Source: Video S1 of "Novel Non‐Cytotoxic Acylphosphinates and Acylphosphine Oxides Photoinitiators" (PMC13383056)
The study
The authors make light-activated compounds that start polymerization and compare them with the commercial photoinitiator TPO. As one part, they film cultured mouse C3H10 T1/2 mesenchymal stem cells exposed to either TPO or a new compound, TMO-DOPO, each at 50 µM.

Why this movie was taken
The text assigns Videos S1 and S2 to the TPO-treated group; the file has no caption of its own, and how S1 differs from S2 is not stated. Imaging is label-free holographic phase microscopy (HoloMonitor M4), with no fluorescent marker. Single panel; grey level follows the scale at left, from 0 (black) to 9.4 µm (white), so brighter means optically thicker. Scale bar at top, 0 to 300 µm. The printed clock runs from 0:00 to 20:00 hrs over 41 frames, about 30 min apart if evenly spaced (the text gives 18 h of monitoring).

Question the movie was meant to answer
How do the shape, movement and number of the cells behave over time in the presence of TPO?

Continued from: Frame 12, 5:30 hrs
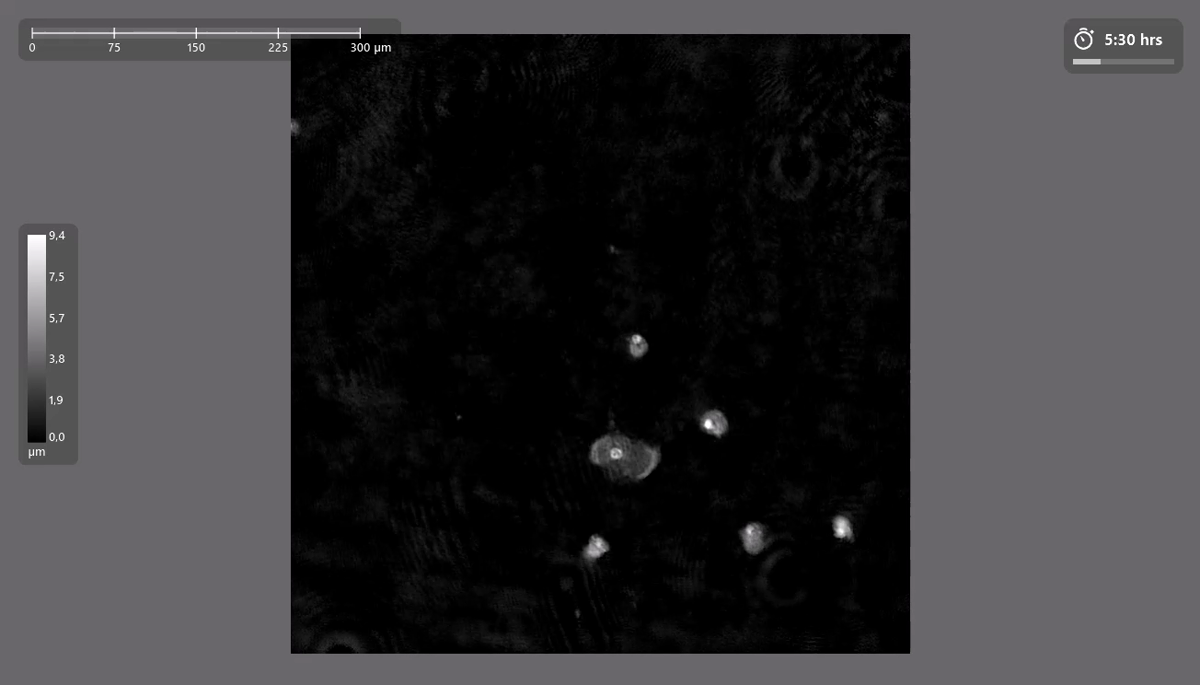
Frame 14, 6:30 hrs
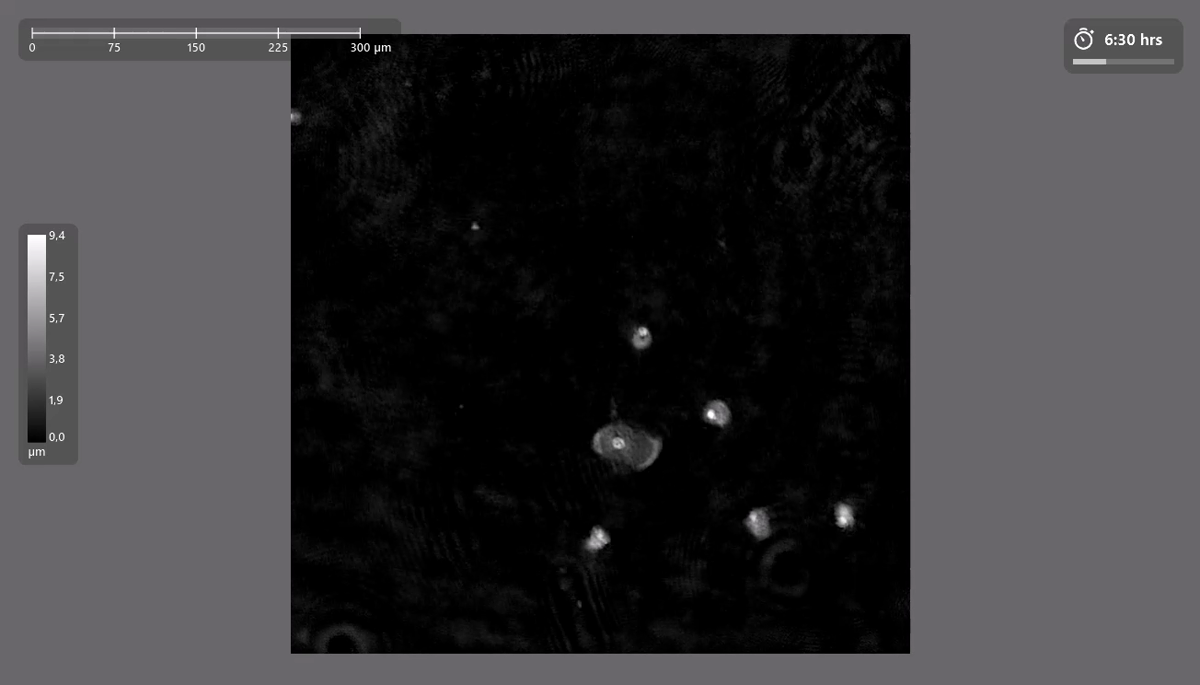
The cells remain arrested. Over this hour none crawls, respreads or divides, and most of them move about 8–10 µm together with a small isolated speck, so this is field drift. The former drifter keeps its place relative to the flattest cell and extends no lamella, which favours lasting passive contact over recovery. The flattest cell keeps its footprint, rim, dense spot and strand. Its long-stable dense and dilute regions fit a cell that no longer remodels its cortex, probably dying or dead, though metabolic arrest is not excluded.

The left-hand cell of the pair again moves about 5 µm beyond the drift, narrowing the gap from about 83 to 79 µm. Its dense region turns only slightly, so a loosely held cell shifting in place remains likelier than migration.

A small granular fragment, first visible at 6:00, seems to travel about 130 µm in half an hour. If it is the same particle, the medium is still flowing, so the nearby cells must retain some grip on the dish.

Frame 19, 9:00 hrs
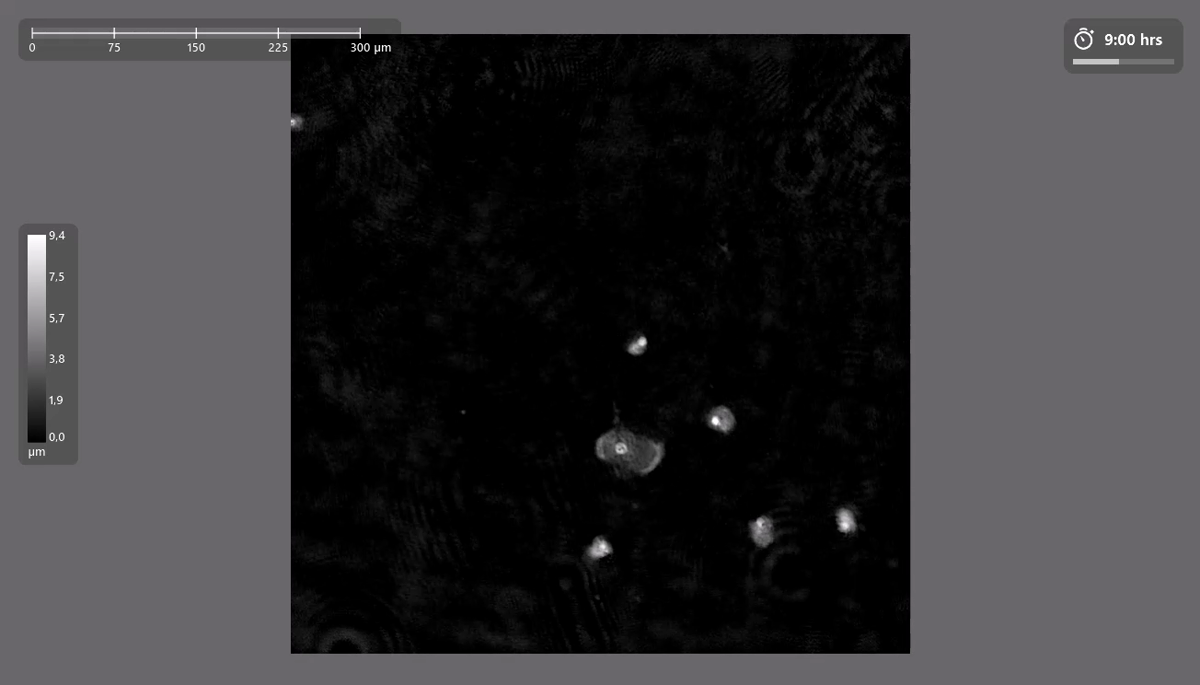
The cells stay arrested through another 2.5 hours: none crawls, respreads or divides, and the field shares a net drift of about 7 µm. The flattest cell keeps its footprint, rim, dense spot and strand, and the solitary cell its dense spot in a pale body. This is unlike a living cell's constantly remodelled cortex, so death or profound arrest remains likely. The cells have not broken up either, and TPO's role is untested here.

The former drifter is the least secure. Its dense spot turns to one side by 7:00 as the cell shifts about 7 µm relative to the flattest cell, then holds; by 9:00 it moves another 5 µm or so and looks more compact. Rocking on a weak attachment fits better than migration.

The granular fragment apparently crosses the dish in successive steps of about 100–145 µm until 8:00, then is gone. Its steady course strengthens the case for flowing medium and residual grip in the other cells, though flow may be slower near the substrate.

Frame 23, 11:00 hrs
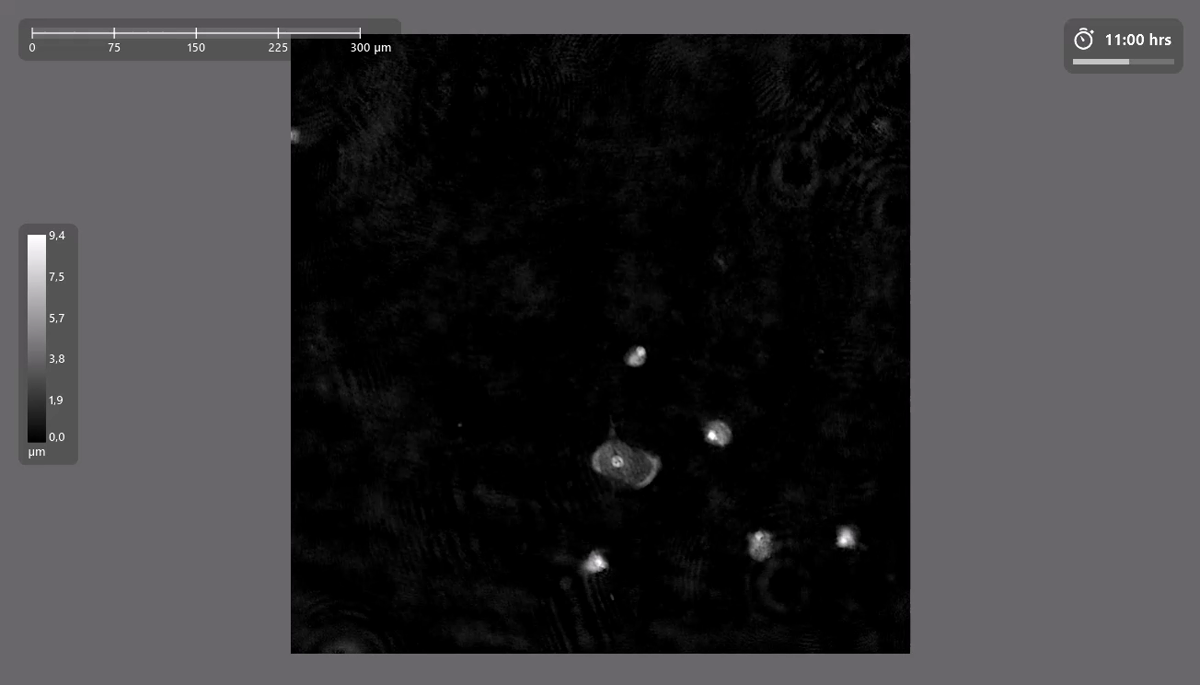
The cells remain arrested for another two hours: none crawls, respreads or divides. Nearly all of them, with the small isolated speck, shift about 12 µm in the same direction, mostly in the last half hour, so this is field drift rather than migration. The flattest cell keeps its footprint, rim, dense spot and strand, and the solitary cell its dense spot in a pale body. Such fixed internal order is hard to reconcile with an active actomyosin cortex, yet neither cell breaks apart. They may be dead but intact remnants, though profound arrest remains possible.

The right-hand cell of the pair is the one exception. Upright and elongated until 10:00, it looks rounder by 10:30, and by 11:00 it lies about 4–5 µm beyond the shared drift. A loosely held cell tipping on its attachment would explain both; slow rounding is possible. The former drifter moves no more than the others and keeps its dense spot's orientation, so its earlier rocking has paused. TPO's role remains untested here.

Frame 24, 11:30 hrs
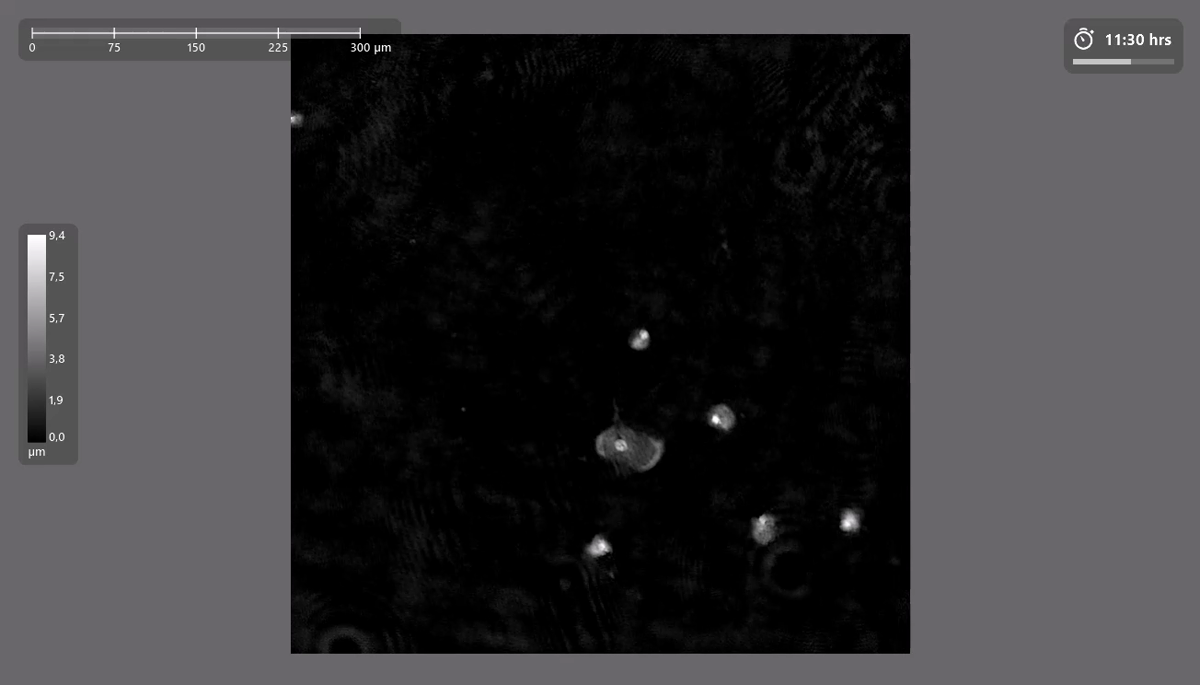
The cells stay arrested: none crawls, respreads or divides. All six in the main group, together with the isolated speck, shift about 15 µm in the same direction while keeping their spacing to within a micrometre or two. This is field drift, slightly larger than before, and not coordinated migration. The right-hand cell of the pair no longer moves beyond the shared drift, so its displacement by 11:00 was brief, which fits passive tipping better than the start of crawling.

The flattest cell keeps its pale body, rim, dense spot and strand. Faint hairs along its lower edge are clearer now, perhaps old retraction fibres brought out by a small focus change, since the margin has not advanced. The former drifter and the solitary cell also hold their dense spots in place. A dense body cut off by the left field edge moves with the drift too, so it is probably another settled cell or remnant, not a new arrival. Death remains likely but unproven.

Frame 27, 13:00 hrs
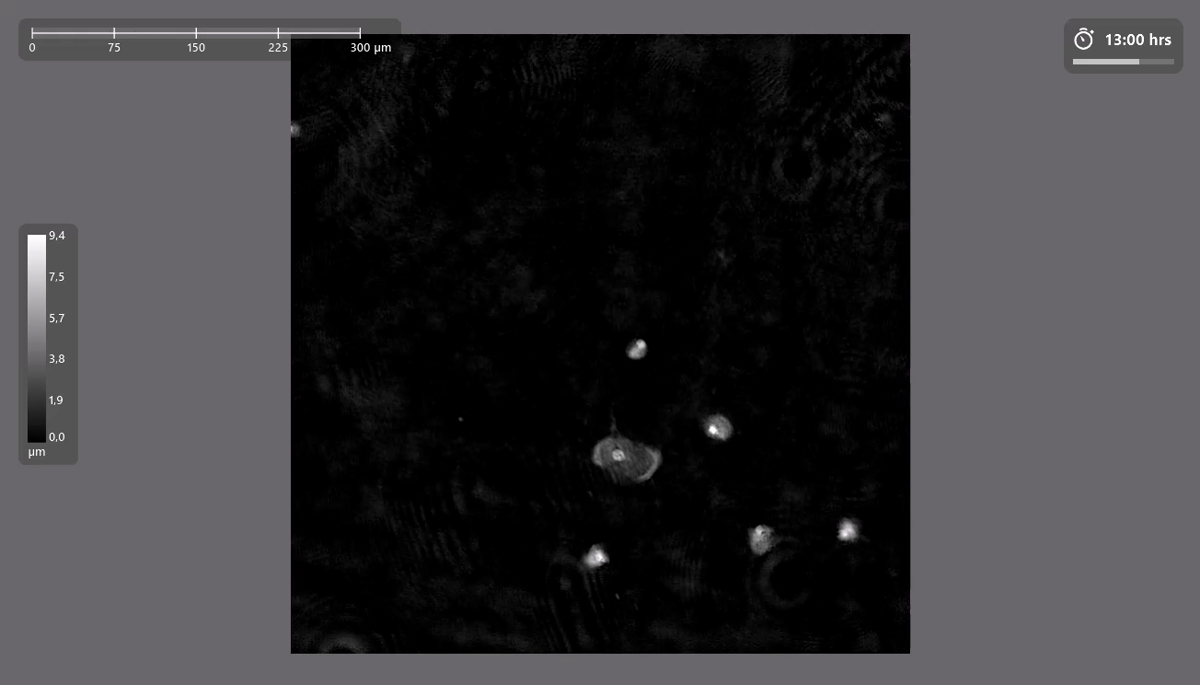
The cells remain arrested for another 90 minutes: none crawls, respreads or divides. All six in the main group, the isolated speck and the body at the field edge shift about 9 µm in the same direction. The cells keep their spacing, so this is field drift, and even the weakly held former drifter and the pair show no clear movement of their own. The medium around them is probably quieter now, or their passive contacts are holding.

The flattest cell keeps its pale body, rim, dense spot and strand, and the solitary cell its dense spot. Neither swells, shrinks nor bursts, as might be expected if water and solutes have already equilibrated across a leaky membrane, though this movie cannot test permeability. The hairs beneath the flattest cell fade again while its margin stays put, which supports a focus change over growth or loss of protrusions. Death remains likely but unproven.

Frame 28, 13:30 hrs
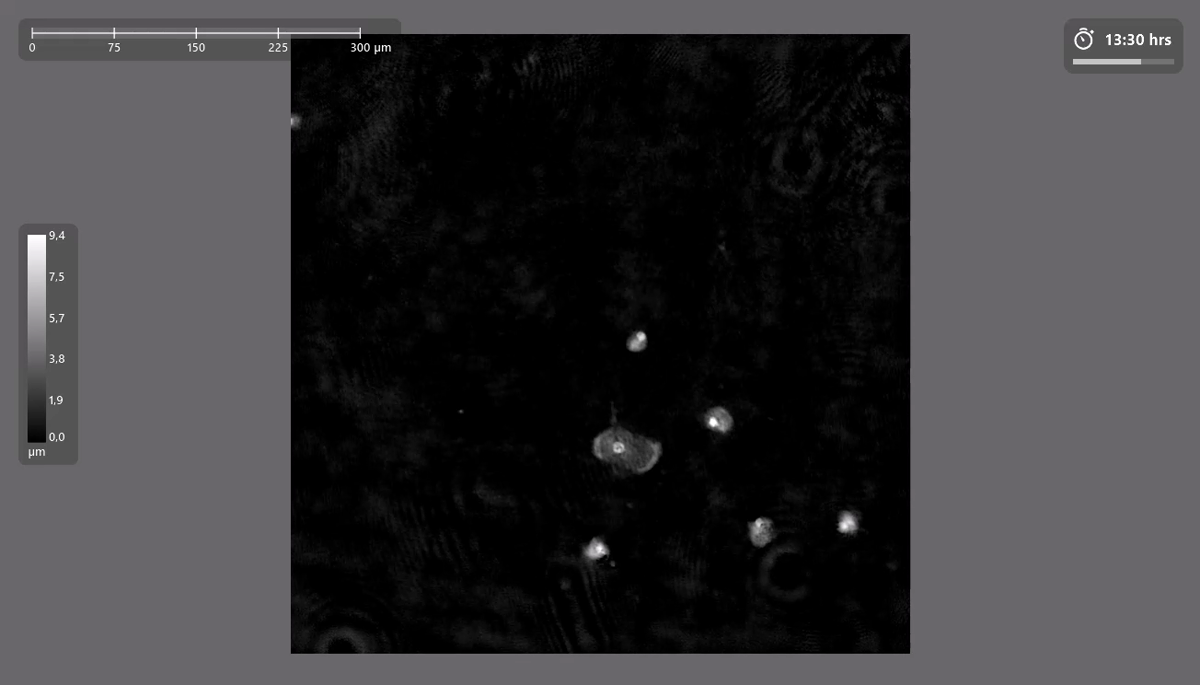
The cells remain arrested: over this half hour none crawls, respreads or divides. The six in the main group, the isolated speck and the body at the field edge all shift about 7 µm in the same direction, so this is field drift again, with no cell clearly moving on its own. The flattest cell keeps its pale body, rim, strand and dense spot, and the former drifter and the solitary cell hold their dense spots in the same orientation, as expected of cells held by passive contact with no working cortex to rearrange them.

The left-hand cell of the pair looks slightly rounder and more mottled, but its dense cap stays on the same side. A small tilt or focus change would explain this as well as real remodelling. A small particle now lies beside the flattest cell's compact neighbour, about 20 µm from its centre. A similar particle lay about 40 µm away at 13:00, so this is probably debris that has drifted closer and not material newly shed by that cell, which does not visibly break up. Death remains likely but unproven.

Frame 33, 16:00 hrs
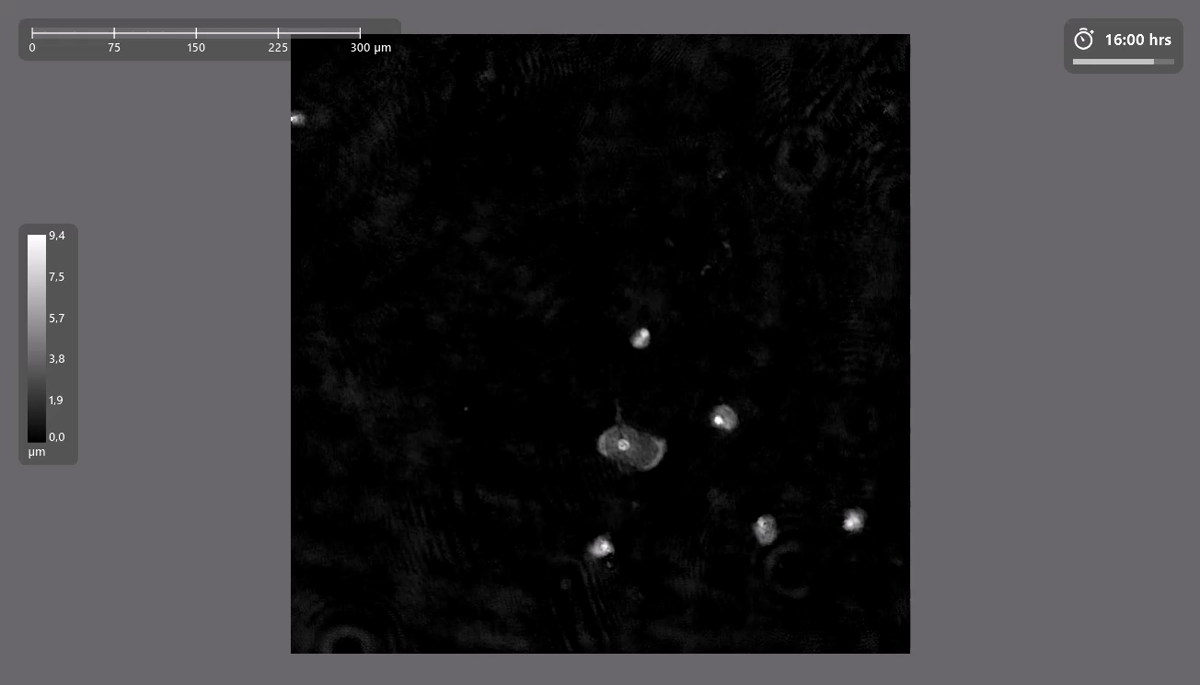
The cells remain arrested through another 2.5 hours: none crawls, respreads or divides. The six in the main group and the isolated speck move back and forth together, ending about 5 µm from where they began and with nearly unchanged spacing, as stage drift would produce. The flattest cell keeps its pale body, rim, strand and dense spot. The former drifter and the solitary cell also keep their internal patterns, so the long-lived structure still looks passive rather than actively maintained.

The left-hand cell of the pair becomes smoother and slightly narrower, more upright in outline, while staying about 80 µm from its partner. This could be slow shrinkage of a failing cell or a small tilt on weak attachment; with no lamella, recovery is unlikely.

The small particle near the flattest cell's compact neighbour stays close to it, so it is probably stuck there rather than drifting past. A few faint flecks newly visible above the group may be loose debris, but their source is unclear. Death remains likely but unproven.

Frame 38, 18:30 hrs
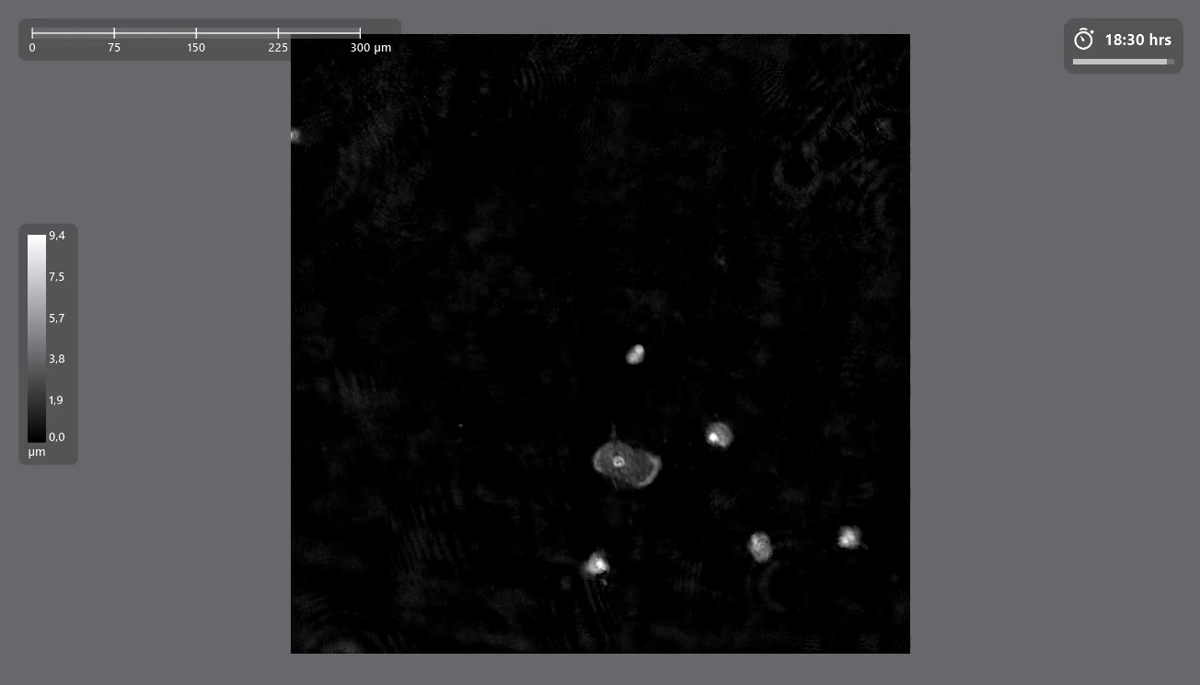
The cells remain arrested through 18:30: none crawls, respreads or divides. All six in the main group and the isolated speck shift about 15 µm together, mostly in the last half hour, and the pair stays about 80 µm apart, so this is field drift. The solitary cell keeps its dense spot in a pale body, and the flattest cell its footprint, rim and spot, with no sign of the swelling or fragmentation that would mark a new stage of breakdown. These are probably dead but intact remnants, though profound arrest remains possible.

The flattest cell's strand looks shorter and fainter at 18:30. An old adhesion remnant may be breaking, but the hairs beneath the cell fade at the same time, so a focus change is at least as likely. The former drifter looks slightly narrower and more two-lobed, fitting slow shrinkage or a small tilt. Most of the faint flecks above the group are gone by 17:00, supporting loose debris. Without a control, TPO's role stays unresolved.

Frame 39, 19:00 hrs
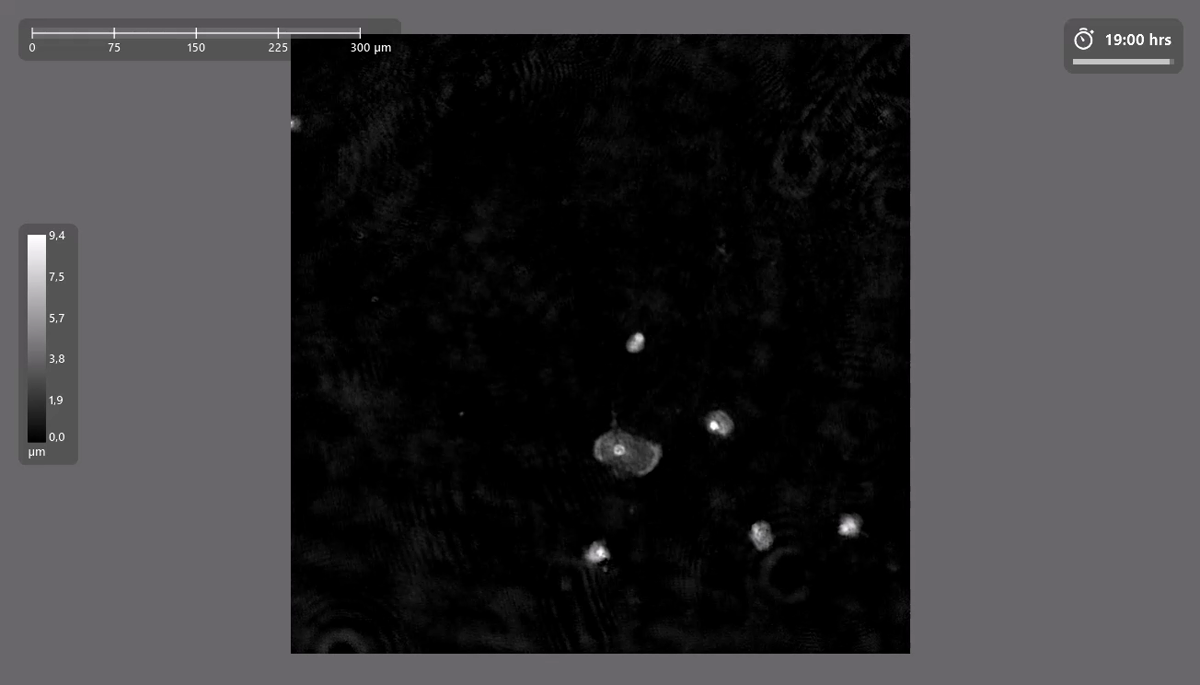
The cells remain arrested: none crawls, respreads or divides over this half hour. All six in the main group, the isolated speck and the body at the field edge shift about 10–11 µm in the same direction. The pair still lies about 80 µm apart, so this is field drift again.

The flattest cell's strand can be followed farther out again, thin and beaded, while the cell's footprint, rim and dense spot are unchanged. Its shortening at 18:30 was therefore probably a focus effect and not an old adhesion remnant breaking; regrowth is unlikely in a cell whose margin has not advanced. The former drifter looks more evenly oval and less two-lobed, which weakens my suggestion of slow shrinkage there, since a small tilt or focus change would reverse like this.

The solitary cell also keeps its dense spot in place. These intact but inert bodies are probably dead, though this is still not proven.

